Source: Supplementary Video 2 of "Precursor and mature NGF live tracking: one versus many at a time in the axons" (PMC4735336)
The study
The authors attach one small dye to each monomer of purified human NGF or its unprocessed precursor, proNGF, at the same C-terminal site. They add the protein to cultured rat dorsal root ganglion neurons in microfluidic devices with separate soma, channel and axon-tip compartments, and track single fluorescent vesicles.

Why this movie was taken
It is the proNGF example; a companion movie shows mature NGF. Neurons received 2 nM fluo-proNGF, and the movie was acquired about 86 min later. Green is the dye-labelled proNGF (probably Alexa488); axons are not separately marked. Wide-field epifluorescence at 37 °C, one panel, background subtracted. Scale bar 20 µm. The compartment is not stated for this file; probably protein was added at the axon tips and the channels imaged. Which image side faces the cell bodies, and the frame interval, are not given. Each image seems to be stored about twice.

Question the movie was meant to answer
What does labelled proNGF do in living axons: does it move, in what way, and how bright are any spots?

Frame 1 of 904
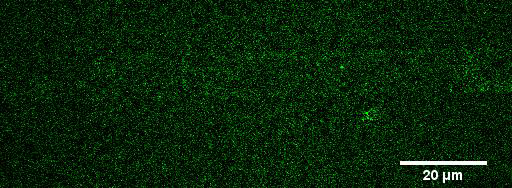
Sensory neurons of the dorsal root ganglion extend long axons whose tips sample growth factors released by their targets. In earlier work, mature NGF dimers bind TrkA and p75NTR at the tip, are endocytosed, and are carried by dynein along microtubules toward the cell body in signalling endosomes, at roughly a micrometre per second with pauses. ProNGF keeps its pro-domain, binds p75NTR more strongly and TrkA more weakly than mature NGF does (PMC6395390), also binds sortilin, and can favour death over survival signalling, so its uptake, cargo load and transport may differ. With one dye per monomer, an intact, fully labelled dimer carries two dyes, and a vesicle's brightness roughly reports how many proNGF molecules it holds.

About 86 minutes after 2 nM proNGF was added, the axons hold little cargo that a single frame can show. One compact point of proNGF signal is a good candidate for a vesicle. It sits in a faint band about 9 µm wide, probably a bundle of axons in one channel, with a diffuse haze toward one end. The most conspicuous object, an irregular ring nearly 4 µm across and about 13 µm from that point, lies outside the band, centred roughly 5 µm beyond its edge. It is too broad for a focused vesicle and is probably an aggregate or particle away from the axons. The axons themselves are unmarked, so only moving proNGF will trace their paths, and neither motion nor its direction can be judged yet.

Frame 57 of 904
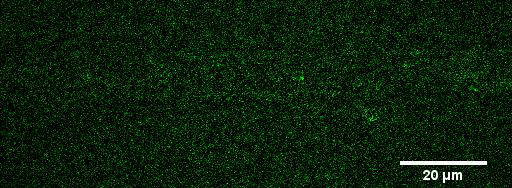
The axons are carrying several small packets of proNGF along directed paths. The compact point is a real particle: it advances about 9 to 10 µm over this interval, fairly evenly, without a visible reversal or long stop. Diffusion would wander back and forth, so this is most likely an endocytic vesicle hauled along microtubules, probably by dynein if its heading is toward the cell body, which the movie does not tell us. Its path slants and then levels out, presumably following the unmarked axon. Far ahead of it a dimmer packet gains roughly 6 µm the same way.

Other vesicles are nearly paused. A spot at the edge of the haze shifts only about 1 µm, and a dim one between it and the leading particle creeps 1 to 2 µm, both in the common direction. Motors on neighbouring vesicles are therefore not equally engaged. All these spots lie inside the faint band, so it probably is the axon bundle.

The ring beside the bundle stays put and dims slightly, as bleaching would produce; lying outside the axons' routes, it is not good evidence for stalled endosomes. Speeds cannot be given without the frame interval.

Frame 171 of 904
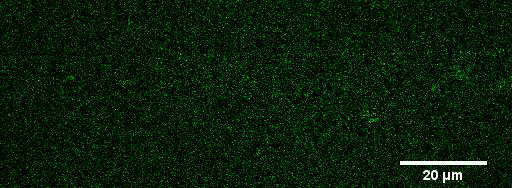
A second proNGF packet has resumed directed transport. The faint spot near the haze, nearly stalled at first, covers about 10 µm in the same direction as the earlier traveller, creeping, then nearly stopping, then running fastest at the end. Stop-and-go motion with a consistent heading fits an endocytic vesicle whose motors intermittently engage a microtubule, though dynein remains a guess while the soma side is unknown. The earlier traveller gains about 5 µm more before I lose it against the noise, and a far-ahead packet creeps almost 4 µm and then stalls.

Transport is not purely one-way. On the opposite side of the bundle, a dim packet backs up by about 2.5 µm between roughly frames 65 and 87, then turns and covers about 7 µm in the usual direction. A brief reversal on a steady overall heading is what opposing motors on one vesicle would give; in hippocampal axons, Rab5 endosomes also move both ways with a strong retrograde bias (PMC6385319). Another dim packet runs about 7 µm behind it. The separate routes suggest several axons, or several tracks, carrying proNGF side by side.

The ring outside the bundle stays fixed and keeps fading slowly; its flicker is noise-like. Cargo stays sparse and mostly dim, consistent with few proNGF molecules per vesicle.

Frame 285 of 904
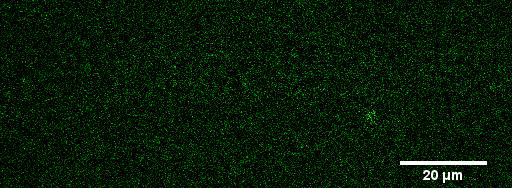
The same proNGF packet keeps up stop-and-go transport along its axon, and it briefly reverses. The second traveller gains about 4 µm, halts near frame 195, backs up a little over 1 µm by about frame 215, then runs roughly 12 µm in its original direction. A halt, a short back-step and a resumed run fit a vesicle carrying opposing motors, with the usual direction winning, rather than free diffusion. It dims late in the interval but remains just traceable, so I read this as focus and noise rather than lost cargo.

The bundle carries other packets at the same time, all with the same net heading. The far-ahead one leaves its stall and covers about 11 µm; the one that had reversed on the other side of the bundle runs about 9 µm before it is lost; and a dim one, nearly static at first, accelerates to about 17 µm. Such unequal starts and stops show that vesicles move independently rather than with bulk flow. Midway along, a compact spot appears, drifts 1 to 2 µm backward and then returns, so it is almost held in place; it could be the first traveller regaining focus, but the link is faint.

The ring beside the bundle stays fixed and does not join the transport.

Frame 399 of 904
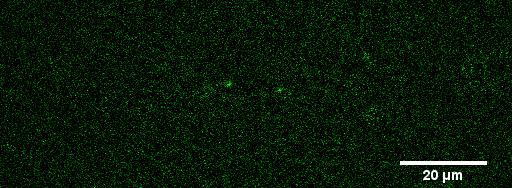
The axons now move two bright proNGF packets on nearly parallel routes about 2 µm apart, both in the common direction away from the haze. The leader comes into view near frame 300, runs quickly, then slows, covering about 12 to 13 µm without a visible reversal. The follower is the stop-and-go packet from before: it stalls near frames 310 to 330, then runs again, gaining about 20 µm over the interval and closing the gap from roughly 19 to 12 µm. Unequal rates on neighbouring paths suggest each vesicle engages its motors independently rather than drifting with bulk flow. The shared heading fits dynein-driven retrograde transport, still unproven without the soma side.

Both packets are brighter and more compact than most earlier ones, so cargo is not uniformly dim; they may hold more proNGF or sit in better focus. Since the follower was dimmer just before, focus clearly contributes. The leader passes the nearly static spot that appeared earlier, which is then no longer distinct, so overlap or merging is possible. On the far side of the bundle another dim packet enters a run of about 14 µm, while the far-ahead packet leaves the field. The ring outside the axons stays fixed.

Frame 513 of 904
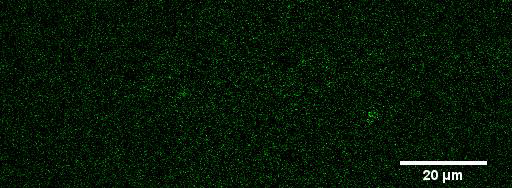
The follower is now the clearest example of processive proNGF transport in the movie. It covers about 22 µm in the direction it has kept overall: a run that slows to a near-stop around frames 460 to 475, then a run of about 11 µm. Near-full resumption after a stall, with no reversal in this interval, suggests that its motors re-engaged a microtubule, probably dynein if this heading leads to the soma. It stays compact for most of the run, then fades at the end, more likely through defocus or bleaching than cargo loss.

The leader slows, gaining only about 4 µm by frame 455 while the gap shrinks to roughly 5 to 6 µm. There its signal meets a second spot: one particle stays almost in place and another moves on, probably the leader, to be seen about 10 µm farther along by frame 513 on a path bending across the bundle. The follower passes the slow spot along a line about 2 µm to one side, so the packets used neighbouring axons, or separate tracks in a wide one, and neither blocked the other.

At least two dimmer packets also travel: one ahead runs about 12 µm between frames 440 and 505, and one on the far side of the bundle covers about 6 µm, stalls, then moves again. The ring outside the axons stays fixed.

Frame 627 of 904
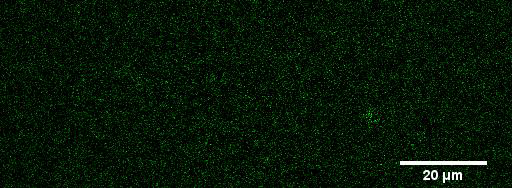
Two proNGF packets on neighbouring routes now behave very differently. The long-running follower continues along its level path for about 22 µm, dimming almost into the noise but still traceable, so its motors stay engaged for much of the interval. The compact spot about 4 µm to its side, probably the former leader, is instead undecided: it creeps almost 3 µm forward, holds until about frame 550, backs up a little over 1 µm, runs about 10 µm in the usual direction by frame 609, then drifts backward again by 1 to 2 µm. Repeated short reversals around one long run fit opposing motors on the same vesicle, with transient detachment or a local obstacle as alternatives.

A second, weaker packet follows this one, about 3 µm behind near frame 567, and travels about 7 µm before it is lost; it is a distinct vesicle, since both are visible together.

Other cargo is held. One spot at the far edge of the bundle moves only 1 to 2 µm before it fades, and another, mid-field, stays almost fixed from about frame 570 on. Stopped and moving endosomes therefore share the bundle, as unequal motor engagement would predict. Nearer the haze, a dim packet advances about 7 µm. The ring outside the axons stays fixed. Traffic remains sparse and mostly dim.

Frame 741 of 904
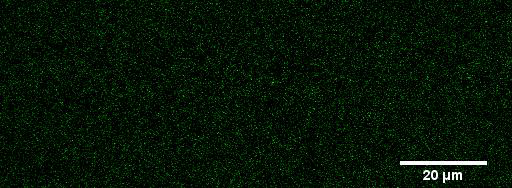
One axon carries the long-running follower out of view. The vesicle is dim at first, brightens, runs steadily, pauses for about 20 frames just before the edge and leaves the field near frame 738, having moved about 20 µm in this interval. Its track can be followed back, with a few faint stretches, to the spot that was nearly paused beside the haze at the start: about 110 µm in one net direction, with stalls and one short back-step. A vesicle that keeps its cargo and heading this long is what long-distance transport of an endosome requires, probably by dynein if the soma lies ahead.

Other packets start moving as it leaves. The mid-field spot that had been held in place stays put until about frame 700, then runs about 4 µm; a long pause ending in a run shows that such stationary cargo can still re-engage its motors. Behind it a new packet covers about 11 µm from frame 685 on, and a dimmer one creeps, almost paused, before it too begins to move. The packet that had been backing up drifts a few micrometres farther backward and is lost.

The ring outside the bundle fades and flickers, sinking almost into the noise at times, without moving.

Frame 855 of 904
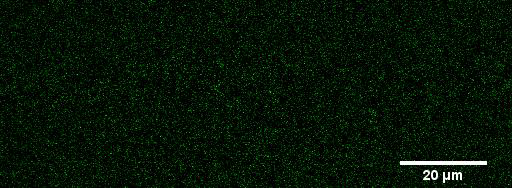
The axons continue to transport proNGF, although the packets are now dim and single views barely show them. The packet that started behind the released spot covers about 12 µm, running, slowing and running again. A dimmer one behind it also leaves its pause and advances about 10 µm, then is held in place from roughly frame 800. On the other side of the bundle one dim packet moves about 11 µm by frame 820, and a second enters and covers about 12 µm in a fast, patchy run from frame 821. Far ahead, a faint one gains about 8 µm.

All share the earlier net heading, so microtubule motors, probably dynein, still move most carriers one way about as they did before. What has changed is visibility: background and signal have both fallen through the movie, which fits bleaching and makes weak vesicles easy to miss. That leaves no ground for calling this a lull in loading, although fewer spots can be detected than at the start.

The ring stays in the same place outside the bundle. Its changes from one moment to the next are noise on a slow fade, so neither recovery of signal nor arrival of a vesicle is needed to explain them.

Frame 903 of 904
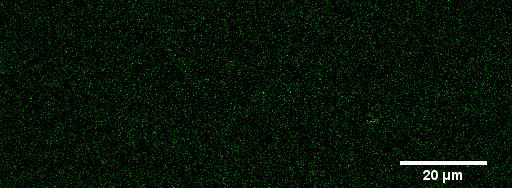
The axons end the movie with cargo that is mostly held or creeping. The dim mid-field packet that had stopped stays almost in place, shifting only 1 to 2 µm, which fits a vesicle whose motors are disengaged or blocked. Another, ahead of it, creeps about 2 to 3 µm, and a faint one far ahead gains about 4 µm before it is lost, both in the usual direction. On the other side of the bundle the fast packet is seen only in scattered patches, too weak to measure. The ring outside the bundle is still in its place, at about a quarter of its starting signal.

Over the whole movie, the proNGF carriers were sparse and mostly dim, and their net movement was overwhelmingly one way, in runs and pauses, with occasional back-steps of about 1 to 2.5 µm. That fits lightly loaded endosomes moved by microtubule motors, probably dynein, with opposing motors sometimes gaining ground. Retrograde direction, speed and the number of proNGF molecules per vesicle remain undetermined here.

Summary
Sensory axons can internalise neurotrophins at their tips and send them to the cell body in endosomes; the movie shows only a stretch of this route, about 86 minutes after proNGF was added. The frame interval is unknown, so times are frame numbers. More than a dozen dim proNGF packets move through a faint band about 9 µm wide, probably one axon bundle. One vesicle can be followed across almost the whole field: nearly paused beside the haze at frame 1, it stalls and backs up about 1 µm near frames 195 to 215, stalls again near frames 310 to 330 and 460 to 475, and leaves near frame 738 after about 110 µm. A second bright packet led it from frame 300, was overtaken on a parallel route near frame 480, and probably is the one that held and reversed twice between frames 550 and 635. Other spots stayed put for long periods; one moved off at about frame 700. Dim packets still travelled 8 to 12 µm between frames 741 and 855. Net movement was overwhelmingly one way, as expected of endosomes driven mainly by one kind of microtubule motor, probably dynein.

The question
Labelled proNGF does move in living axons: discrete packets travel in one net direction, in runs broken by pauses and by occasional back-steps of about 1 to 2.5 µm. Some axonal spots hardly move for tens to over a hundred frames. The spots are few, about five detectable at a time early and between one and two late, and mostly dim. That fits few proNGF molecules per vesicle, but noise, focus and bleaching prevent counting dyes. Speed needs the frame interval, and calling the transport retrograde needs the soma side. In the companion movie of mature NGF, packets share the same mainly one-way, stop-and-go motion with short reversals, but about 14 to 21 are detectable at a time and the brightest stand out more. The two fields differ in noise, axons and possibly display scaling, so this comparison is only qualitative; later work from the group also found NGF endosomes brighter than proNGF ones, in PC12 cells (PMC5288393).

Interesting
First, packets on routes about 2 µm apart moved unequally: the gap between the two bright ones shrank from about 19 µm near frame 343 to 5 or 6 µm by frame 455, and the follower then passed to one side. They may have used separate axons or microtubule tracks. Confidence in the unequal motion is high; an axon membrane dye and tubulin label would test the route.

Second, vesicles with a strong net heading sometimes stepped backward before resuming. Opposing motors on one vesicle would explain this, and Rab5 endosomes in hippocampal axons also move both ways with a retrograde bias (PMC6385319), but transient detachment is possible. Confidence in the back-steps is good, in their cause low; acute inhibition of dynein or kinesin would test it.

Third, the conspicuous fixed cluster is a ring nearly 4 µm across, centred about 5 µm outside the bundle, and it fades steadily to about a quarter of its signal. It is probably an aggregate or particle beside the axons rather than stalled endosomes; its position is well supported, its identity is not. Imaging through focus with an axon label would settle it.

